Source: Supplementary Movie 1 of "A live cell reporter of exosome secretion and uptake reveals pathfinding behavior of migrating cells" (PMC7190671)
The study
The authors modify their earlier reporter, pHluorin-CD63, and use it to film exosomes, small vesicles released when multivesicular bodies fuse with the plasma membrane. CD63 is a membrane protein enriched on exosomes. pHluorin is a GFP variant that is almost dark in acidic compartments and fluoresces at neutral pH, as outside the cell. The new version carries one amino acid change in pHluorin, M153R.

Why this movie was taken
It is part of the basic description of the new reporter beside the original. Both panels show migrating human HT1080 fibrosarcoma cells on fibronectin-coated glass, filmed by widefield epifluorescence. Upper panel: stable expression of pHluo_M153R-CD63 (green) and the plasma membrane marker mCherry-CaaX (magenta); overlap looks white. Lower panel: a cell transiently expressing the original pHluo-CD63, in greyscale. Images were taken every 30 s; the printed clock (min:s) runs from 00:00 to 59:00. Scale bar 50 µm.

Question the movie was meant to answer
Where does the signal of each reporter appear in and around a migrating cell over time, how does it compare with the membrane marker, and how do the two reporters compare?

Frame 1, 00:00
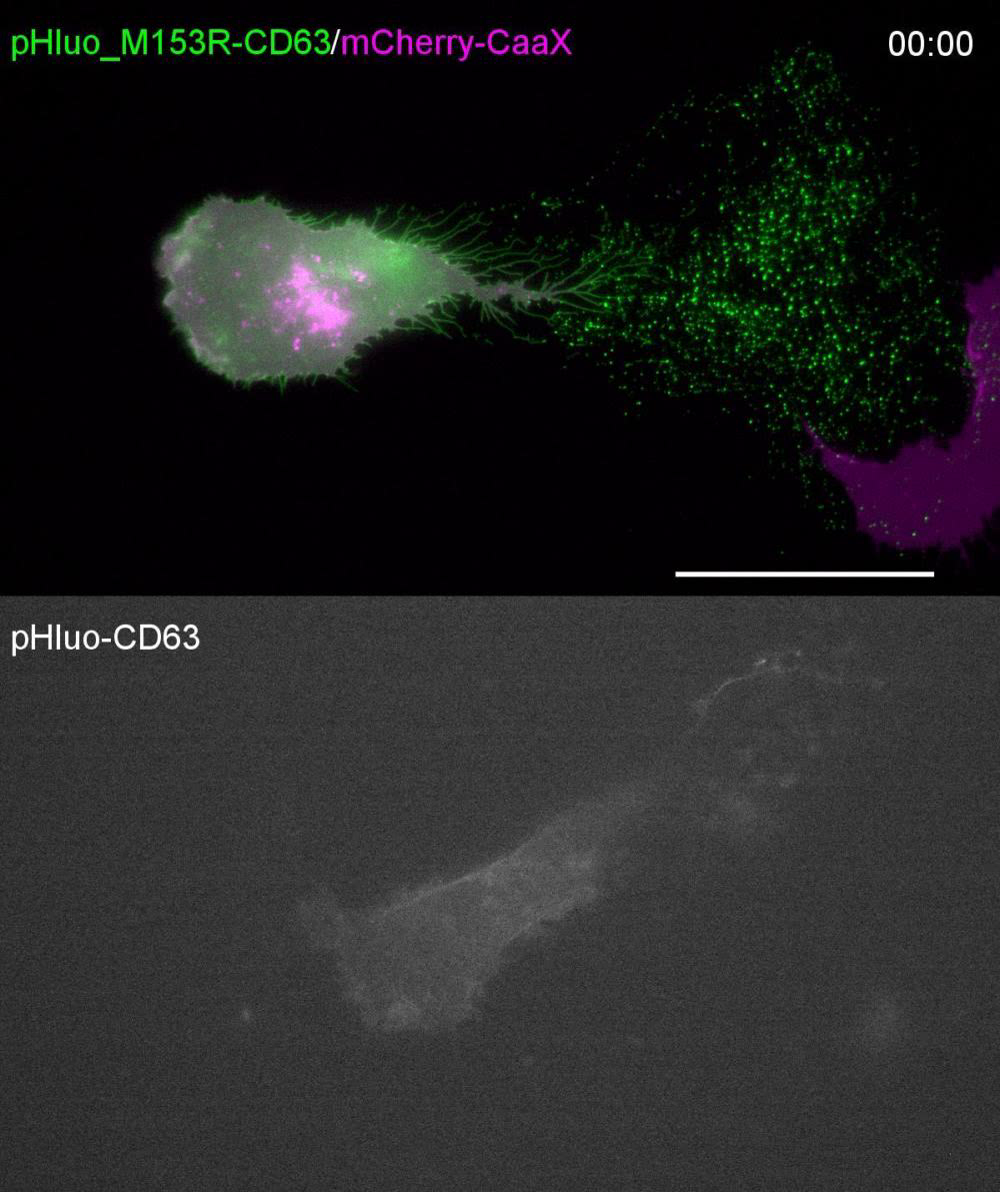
HT1080 cells crawl on fibronectin by extending a broad front and pulling in a narrow rear. They also sort CD63 onto vesicles inside acidic multivesicular bodies. There, lumen-facing pHluorin is nearly dark. Fusion with the plasma membrane exposes it to neutral medium, so released exosomes and surface CD63 fluoresce. mCherry-CaaX marks membrane from its cytosolic face, and the movie asks where the two signals part.

The upper cell is already polarized, with a ruffled front and a tapered tail opposite it. Both markers coat its body, but thin retraction fibres at the flanks and tail are dominated by pHluo_M153R-CD63, so they are probably enriched in CD63. Near the cell centre, compartments far brighter in mCherry show almost no extra pHluorin above the surrounding membrane, as expected if they are acidic endosomes or lysosomes, though membranes lacking CD63 would look the same.

Behind the tail, a fan of CD63 puncta with little mCherry lies on the substrate, probably a trail left along the cell's earlier path. Exosomes fit, but fibre fragments or migrasomes could contribute. The neighbour beside the trail shows mainly mCherry, with scattered CD63 puncta over its area.

The original reporter only faintly outlines its cell and a few structures behind it. Transient expression and display scaling may contribute, so the mutation alone cannot yet be credited.

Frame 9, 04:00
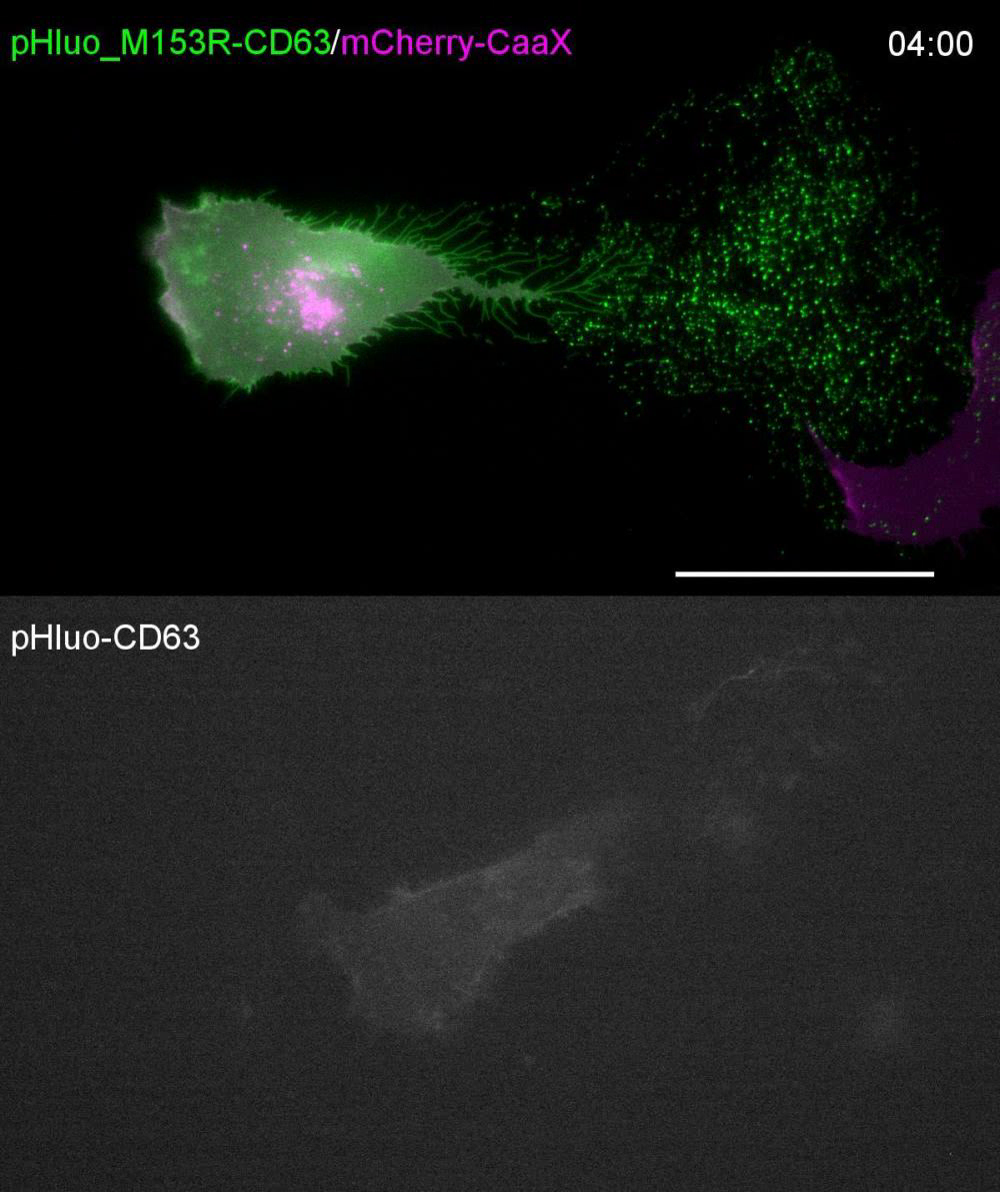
The upper cell widens its front while its rear stays anchored, so it changes shape more than it travels. The rounded, lobed front becomes an angular fan that gains about 2 µm on average and more at one corner, probably by actin-driven protrusion, while the tail and most CD63-rich fibres hold their places, consistent with adhesions there not yet releasing. Beside the tail, however, a curved fibre end is replaced by a ring of separate CD63 dots by 04:00, and a neighbouring fibre draws away from the bright dot at its tip. Breaking retraction fibres can therefore leave puncta, whether these are fibre remnants or vesicles already carried on the fibre.

The CD63 puncta farther back keep their pattern, so they are bound to the substrate rather than drifting. The neighbour draws its edge back slightly, but the puncta beside it stay put, favouring deposits on the glass.

The cell body shifts toward pHluo_M153R-CD63 because mCherry drops abruptly in both cells and in the empty background near 01:00, then holds steady. That is probably a change of illumination or display, not new fusion. A diffuse CD63 patch strengthens behind the front; it could be a membrane fold or near-neutral endosomes, and 30 s sampling cannot identify a fusion. The mCherry-rich compartments rearrange but stay pHluorin-poor.

The original-reporter cell barely moves and looks fainter, though its background darkens too.

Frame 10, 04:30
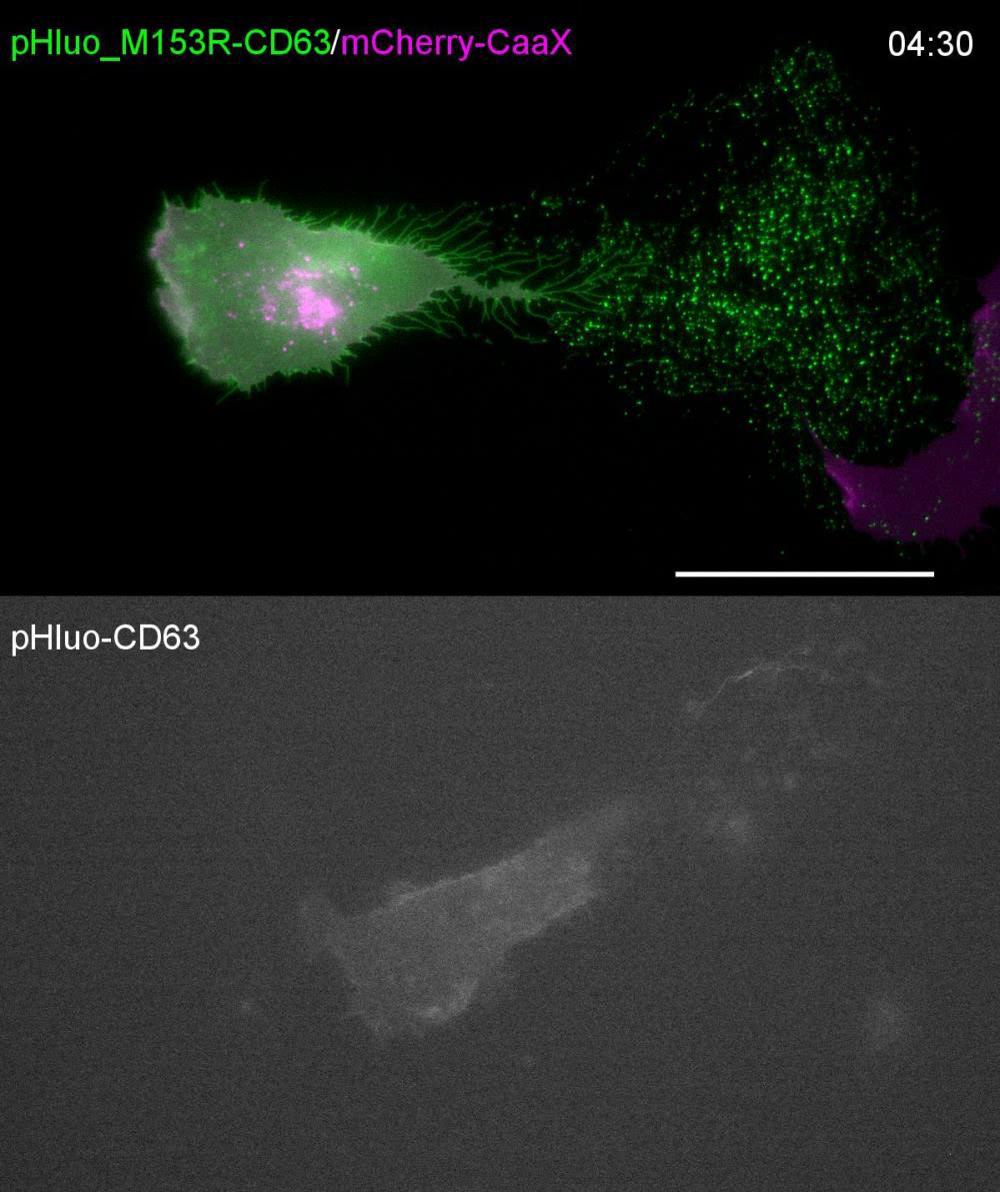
The cells continue slow remodelling of their edges, with no sign of a secretion burst. The pHluo_M153R-CD63 cell reshapes the ruffles along its front, probably by actin turnover, but gains no clear ground while its tail and retraction fibres stay anchored. The diffuse CD63 patch behind the front looks weaker after 30 s, which suits a passing membrane fold or moving endosomes better than a lasting deposit. The mCherry-rich compartments shift slightly and remain pHluorin-poor.

The neighbour keeps its thin pointed edge in place, while a band brighter in mCherry along the margin beside it shifts and thickens, probably a membrane ruffle folding up. The CD63 puncta around it also hold their places, which again points to attachment to the glass.

The original-reporter cell, its faint ruffled margin and the fibre behind it all look brighter, but so does the empty background. This is therefore probably a change in illumination or display, not more CD63 at the surface, and the fainter look at 04:00 likely had the same cause.

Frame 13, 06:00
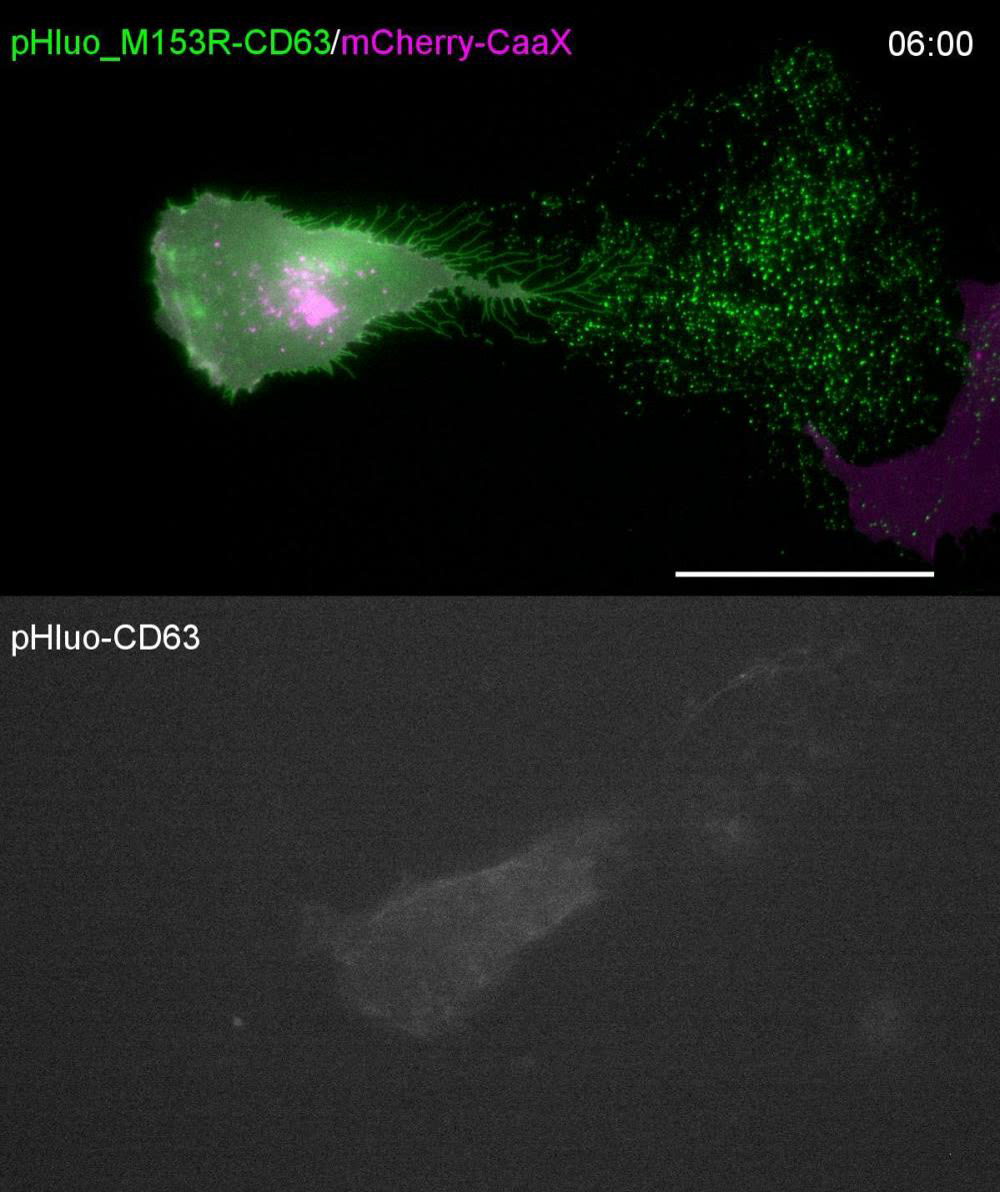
The pHluo_M153R-CD63 cell is still turning over its front more than it travels. The ruffled edge smooths into a rounder margin, and CD63-rich patches now lie just behind it, roughly parallel to the front. These are probably ruffles folding back over the cell. Their low mCherry does not exclude folds, because a moving ruffle can look one-coloured if the channels are recorded in sequence; endosomes near neutral pH remain possible. The tail, its fibres and the CD63 trail hold fast.

The neighbour thins its pointed corner into a narrow process as the margin beside it draws back, while its tip stays put. The tip is probably still adhesive while contraction pulls in the membrane around it. Higher up, its edge spreads slightly toward the trail.

The original-reporter cell rounds out its lower lobe, and the fibre behind it straightens, perhaps under tension. Its signal and the background rise and fall together, confirming that the brightness swings are not CD63 exposure.

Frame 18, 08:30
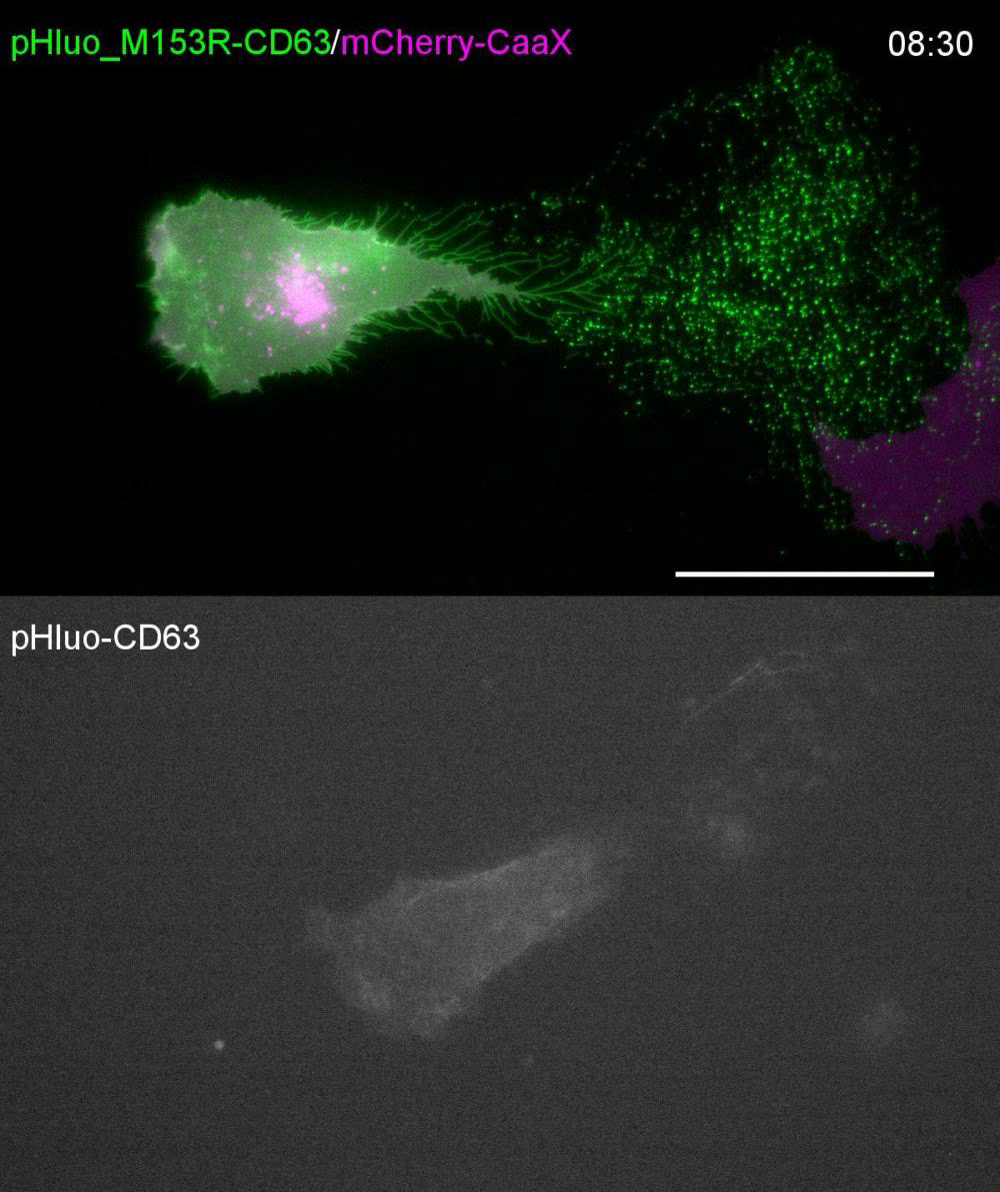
The pHluo_M153R-CD63 cell keeps recycling its leading edge while its rear begins to give. A ruffle thickens at one corner of the front and brightens in both markers, as piled-up membrane should. The patches behind the front instead stay CD63-dominated while breaking into smaller, shifting clumps. This weakens my reading of them as folds: near-neutral endosomes or CD63-rich surface clusters become more likely, though neither is shown. The tail is now shorter and stubbier, probably as actomyosin contraction draws its thin end in, yet the fibres and CD63 trail stay bound to the substrate. Retraction can therefore leave CD63-bearing membrane behind, and no further fibre clearly breaks into dots in these minutes.

The neighbour re-expands from its narrow process into a broader margin, supporting the idea that its tip stayed adhesive. The CD63 puncta beside it hold still.

The original-reporter cell fills out its forward lobe. Its faint deposits barely rise above background, so comparing the trails remains difficult.

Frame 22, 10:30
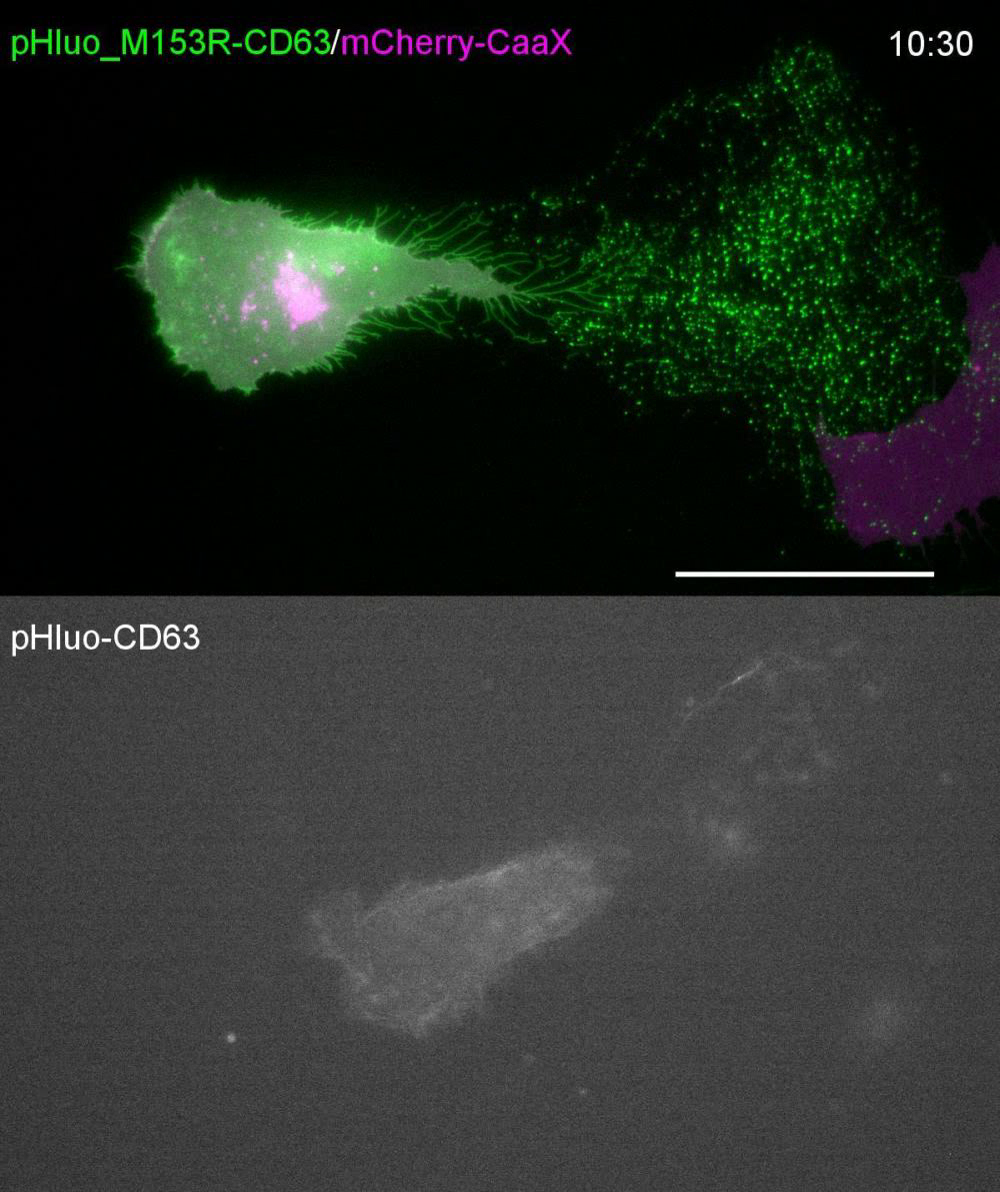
The pHluo_M153R-CD63 cell now pushes one corner of its front ahead. The ruffle there sits just inside the margin while thin membrane and small spikes extend a few micrometres beyond it, probably by actin assembly; the opposite front corner smooths and the tail barely moves.

Just behind the ruffle, the CD63 clumps gather into a streak parallel to it by about 09:30, then shrink and fade by 10:30. They stay CD63-dominated for several frames with little movement, so a delay between channels is unlikely to explain them alone. Surface clusters, or endosomes that took up neutral medium at the ruffle and then acidified, remain possible. No new puncta are evident around this front, so nothing points to secretion there.

The neighbour spreads its lower margin by a few micrometres over glass already carrying CD63 puncta, which stay put.

The original-reporter cell broadens its forward corner. Its rear deposits look clearer, but the background brightens too, so this shows no added CD63.

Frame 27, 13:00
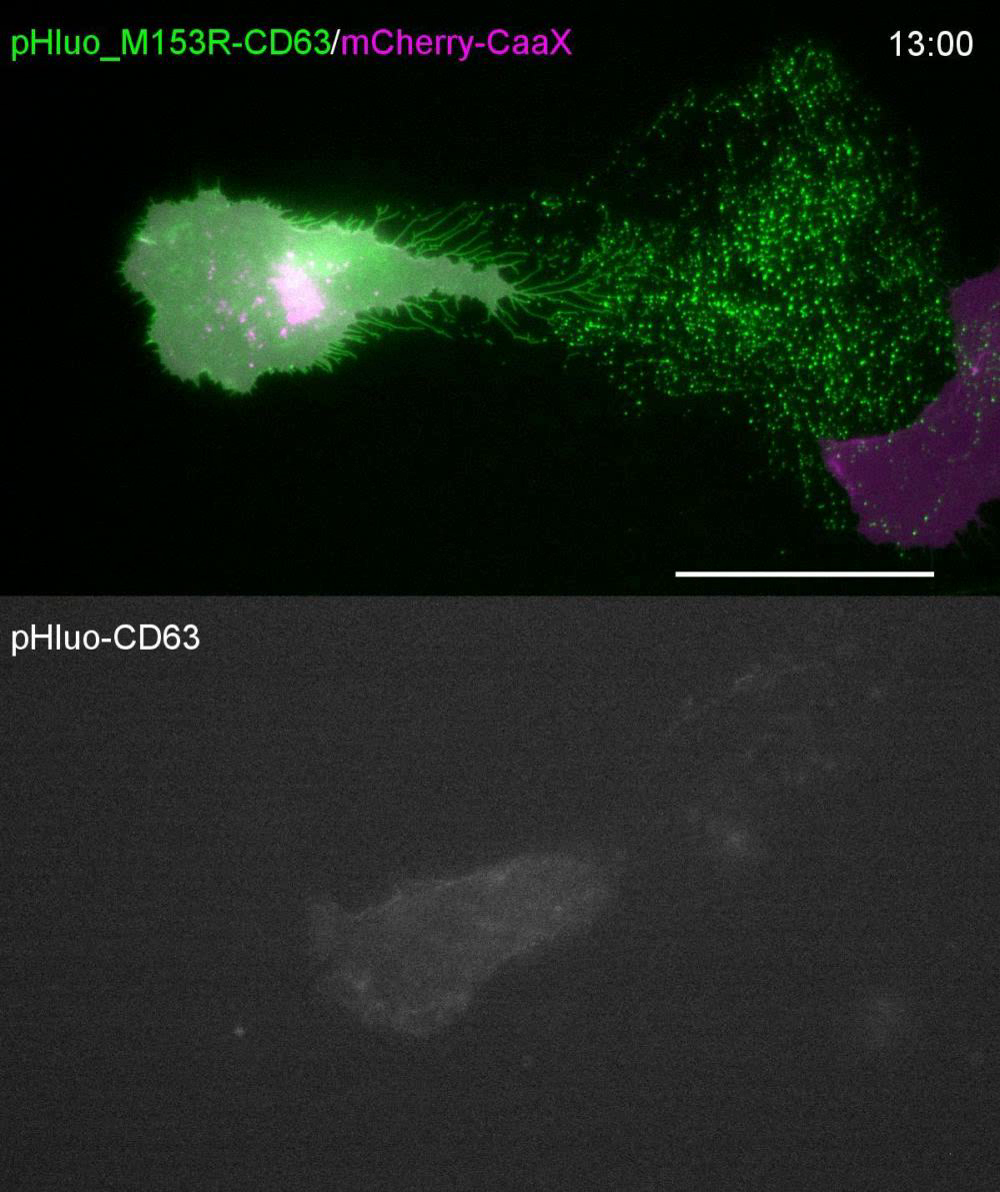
The pHluo_M153R-CD63 cell turns its ruffling corner into a spread lamella. The ruffle flattens by about 12:00, and the margin there advances roughly 2 µm while the opposite front corner gains 4–5 µm, probably through continued actin assembly with new adhesion to the glass. The tail keeps its hold, so this is still extension without whole-cell travel. The CD63 clumps behind the ruffle fade further without leaving puncta, which argues against deposition there but does not separate surface clusters from endosomes. Small mCherry-rich compartments spread forward from the central cluster, probably by transport along microtubules, and remain pHluorin-poor.

The neighbour first spreads its lower margin until about 12:00, then withdraws it by several micrometres while its upper edge spreads toward the trail. CD63 puncta it had covered now lie on bare glass in the same places, strong evidence that they are bound to the substrate rather than carried by this cell.

The original-reporter cell changes little. Its late dimming again includes the background, so it does not show loss of surface CD63.

